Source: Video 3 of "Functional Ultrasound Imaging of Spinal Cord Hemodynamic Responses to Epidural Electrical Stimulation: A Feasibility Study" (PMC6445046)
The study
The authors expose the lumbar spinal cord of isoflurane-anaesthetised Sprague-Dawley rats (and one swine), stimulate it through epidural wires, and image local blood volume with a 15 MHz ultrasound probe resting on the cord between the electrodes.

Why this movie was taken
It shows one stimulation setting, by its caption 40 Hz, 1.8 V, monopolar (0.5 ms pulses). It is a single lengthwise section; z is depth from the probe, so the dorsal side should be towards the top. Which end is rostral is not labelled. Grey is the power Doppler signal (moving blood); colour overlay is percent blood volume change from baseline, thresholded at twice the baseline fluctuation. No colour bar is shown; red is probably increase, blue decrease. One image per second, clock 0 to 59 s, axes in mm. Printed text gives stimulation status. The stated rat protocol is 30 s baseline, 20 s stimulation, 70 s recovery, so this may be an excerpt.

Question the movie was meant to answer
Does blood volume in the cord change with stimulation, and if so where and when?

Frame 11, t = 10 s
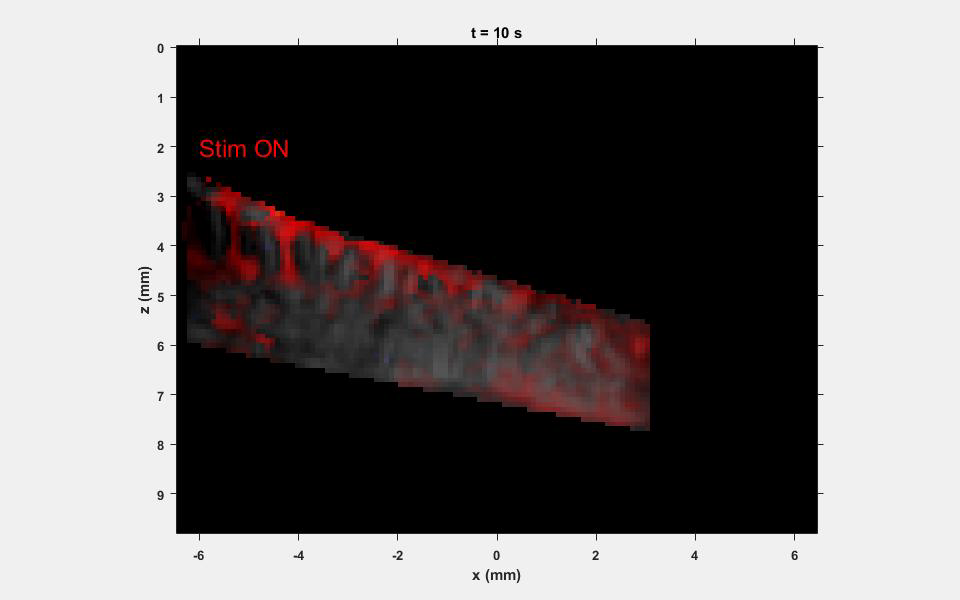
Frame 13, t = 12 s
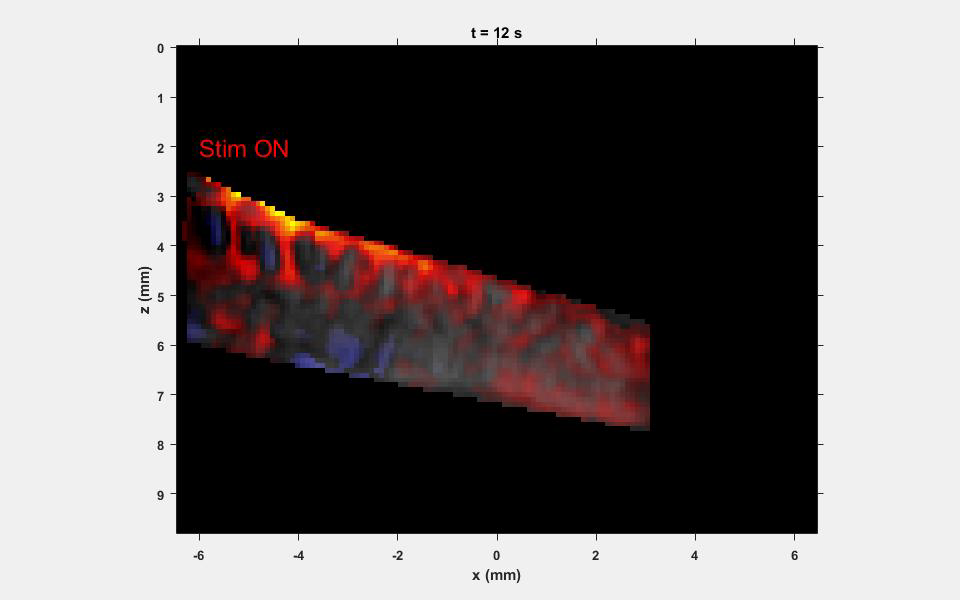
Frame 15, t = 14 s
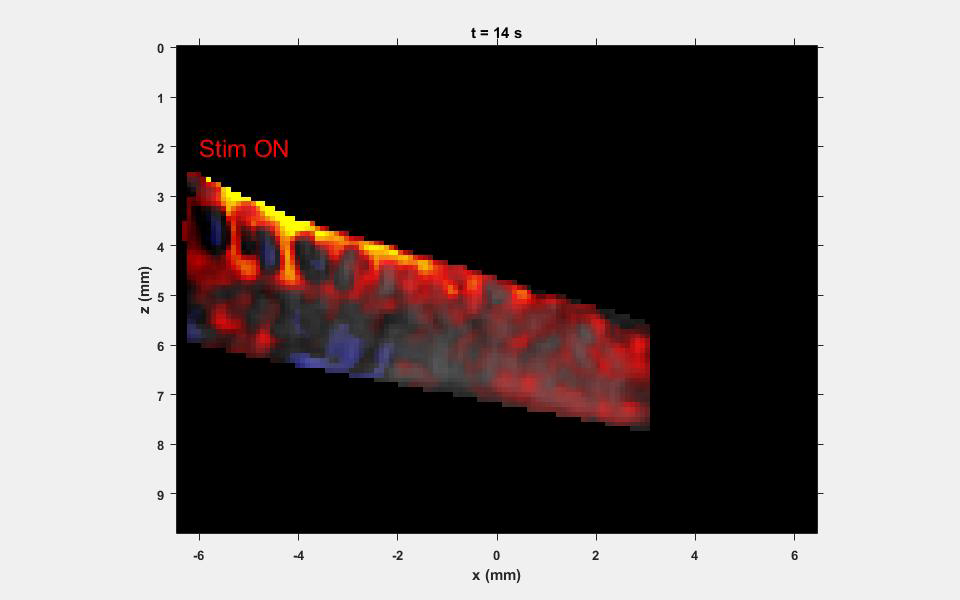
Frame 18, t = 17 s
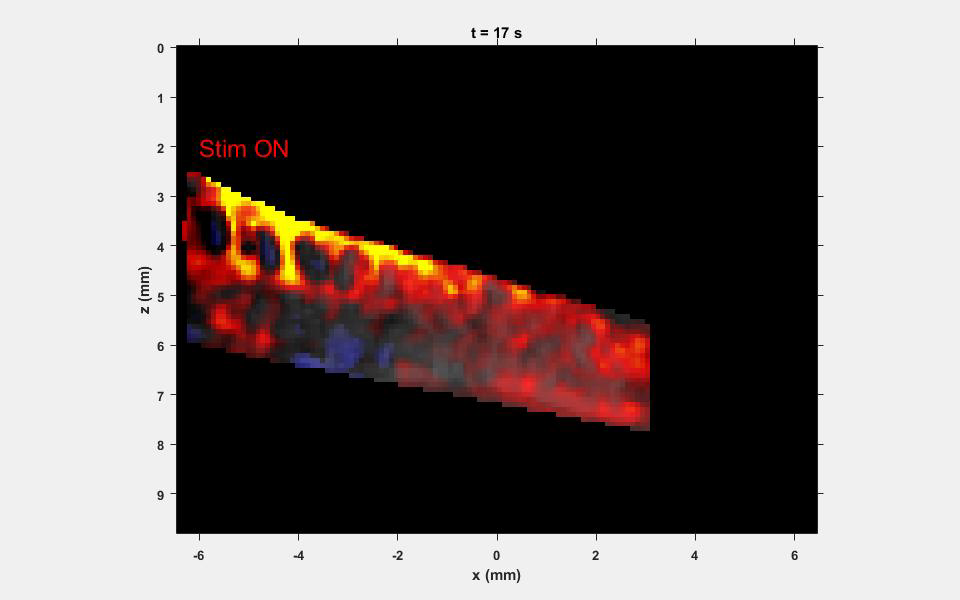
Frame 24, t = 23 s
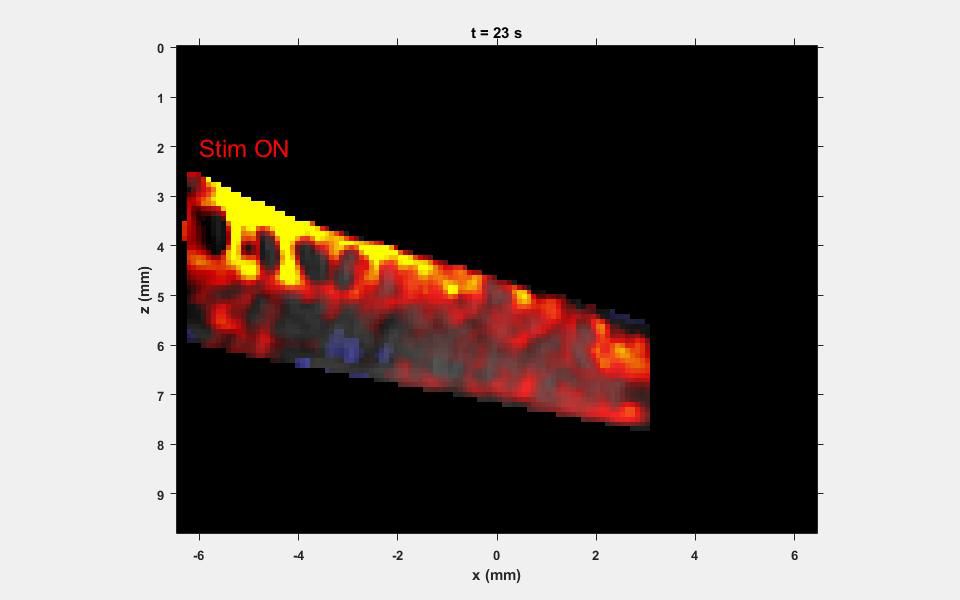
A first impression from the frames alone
Ventral blood-volume loss appears with stimulation, peaks within a few seconds and recovers while the pulses continue. Seen: patches of loss cross threshold at 11 s, are largest at about 13 s, keep a core to about 22 s and are almost gone by 28 s, while dorsal gain is still growing or held. The loss is not one sheet. It is made of discrete patches in fixed places, one of them columnar, with gains between the extreme-end patch and the main group. Established: volume can fall when local arterioles constrict or when shared feeders divert flow, and lower local demand can cause constriction. Inference: fixed, patchy geometry suggests individual vascular territories, perhaps branches of the ventral supply, rather than a uniform shadow. Its early peak and recovery fit transient inhibition of ventral circuits or a brief steal later offset by wider inflow. The notes record a similar loss in two of five companion trials, one possibly this same recording, so it may depend on state.

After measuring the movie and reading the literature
Brief blue patches in stimulated cord, cause unproven
In 2 of 5 trials in one rat, small patches of spinal cord seem to lose blood for about 13 to 15 seconds during electrical stimulation, but most of the same patches turn blue in a further trial about 25 seconds after stimulation ended, so they cannot be taken as a specific response to it; tissue motion is the likeliest cause but was not measured.

No test here measured motion, pressure or neural activity, so the cause is inferred. All counts are from one rat.

The patches are real in the pixels. Blue appears at 11 s, covers most area at 13 s, holds until about 21 s and is nearly gone by 27 s, while dorsal gain keeps growing. The core, column, ventral strip and end patch are as described. Two corrections: the core's depth is a plateau, with only the area peaking early; and loss also sits inside three dark dorsal columns between saturated gains, so it is not purely ventral.

The timing is less biological than it looks. The authors smooth each pixel over 11 samples, and in this recording overlay increments anticorrelate at 11 s. The core falls over 10-13 s and recovers over 21-27 s, about one window later. A dip of a few seconds could be drawn as a 13-s loss; a true slow recovery is not excluded. The blank baseline prevents precise placing of onset.

Trials decide more. Core loss occurs during stimulation in 2 of 5 trials of Video 1; trial 1 is very probably this recording, so trial 2 is the one independent repeat. Trials 3 and 4 show strong gains there at the same setting, trial 5 little, and 1.0 V a weak gain. In trial 4, 24-29 s after stimulation ended, the core becomes a loss. There 90% of the main movie's blue pixels are blue, against 28% of other rostral tissue; ventral correlation is 0.73. Whole-tissue signal is falling then. So, in 1 of 5 trials, the pattern appeared without ongoing stimulation or growing dorsal gain.

I favour a fixed vessel template revealed by residual motion (45%) or a systemic change (20%). The vessel image decorrelates during stimulation, 0.98 to 0.84, without rigid shift; 1.8 V activated muscle; the authors concede non-rigid motion is uncorrected. Against this: both stimulation-period losses begin within about 2 s of onset and end near 23-24 s; the clear OFF recurrence is a single trial after a large response; trial 5's late map matches poorly (0.15); decorrelation could be real local change. Steal or inhibition therefore keep about 25% together. "Artefact" is my best label, not a demonstration.

The paper shows the loss in its videos but never mentions it; its snapshots and positive ROI averages hide it. Cortical negative responses are known (PMC4748280, abstract opening only); limited searches found no spinal equivalent.

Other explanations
Vascular steal (about 15%). For: gain and loss adjacent, loss fades as inflow spreads, onset-locked in 2 trials. Against: trials 3 and 4 have gains in the core during strong dorsal gain; in trial 4 the loss comes while whole-tissue signal is falling. Ventral inhibition with constriction (about 10%). For: onset-locked in 2 of 5 trials, absent at 1.0 V. Against: opposite sign in trials 3 and 4 at the same setting, recurrence without stimulation, simultaneous dorsal patches, EMG increased at 1.8 V. Fixed acoustic shadow: contradicted by core gains in trials 3 and 4. Pixel noise (under 3%): contradicted by reproducible geometry (r=0.73-0.84 with independent epochs). Rigid in-plane shift: at most 0.1 px, disfavoured, though frames were already registered. Remainder unexplained. No rival was tested physiologically.

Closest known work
Only paper opened: PMC6445046, the source. Same recordings; it reports positive ventral change and flags residual motion. Left as new: the uncommented patch loss in 2 of 5 trials and its recurrence off stimulation in 1. Not opened, abstract openings only: PMC4748280, decreased blood flow with inverted optical response in cat visual cortex under transcorneal stimulation, linked to inhibition and excitation (same kind of negative response; cortex, other method); PMC7174996 and PMC10000915, interneurons and vascular control in cortex. No paper on ventral cord blood volume loss found in checks, which search only titles and abstracts of open papers.

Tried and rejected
Rigid shift by phase correlation: none above 0.1 px, so in-plane motion is not shown. Mask-edge tracking: left edge moves from about 217 to 187 px at t=10, but dim pixels becoming coloured explain it; not used as motion evidence. Underlay grey as an unsmoothed readout: core did not dim; uninformative because of blending and normalisation. Lag-11 test: clear in main and trial 1 (same recording), obscured in trials 2 and 3 by alternating frames, weak in 4 and 5. Deconvolution of the 11-s filter not attempted (subthreshold values hidden, baseline blank). Overlay against baseline brightness: ventral r about -0.5 for main, trial 2 and trial 4 late, not pursued. Values are colour units, not percent; Video 1 is separately compressed.

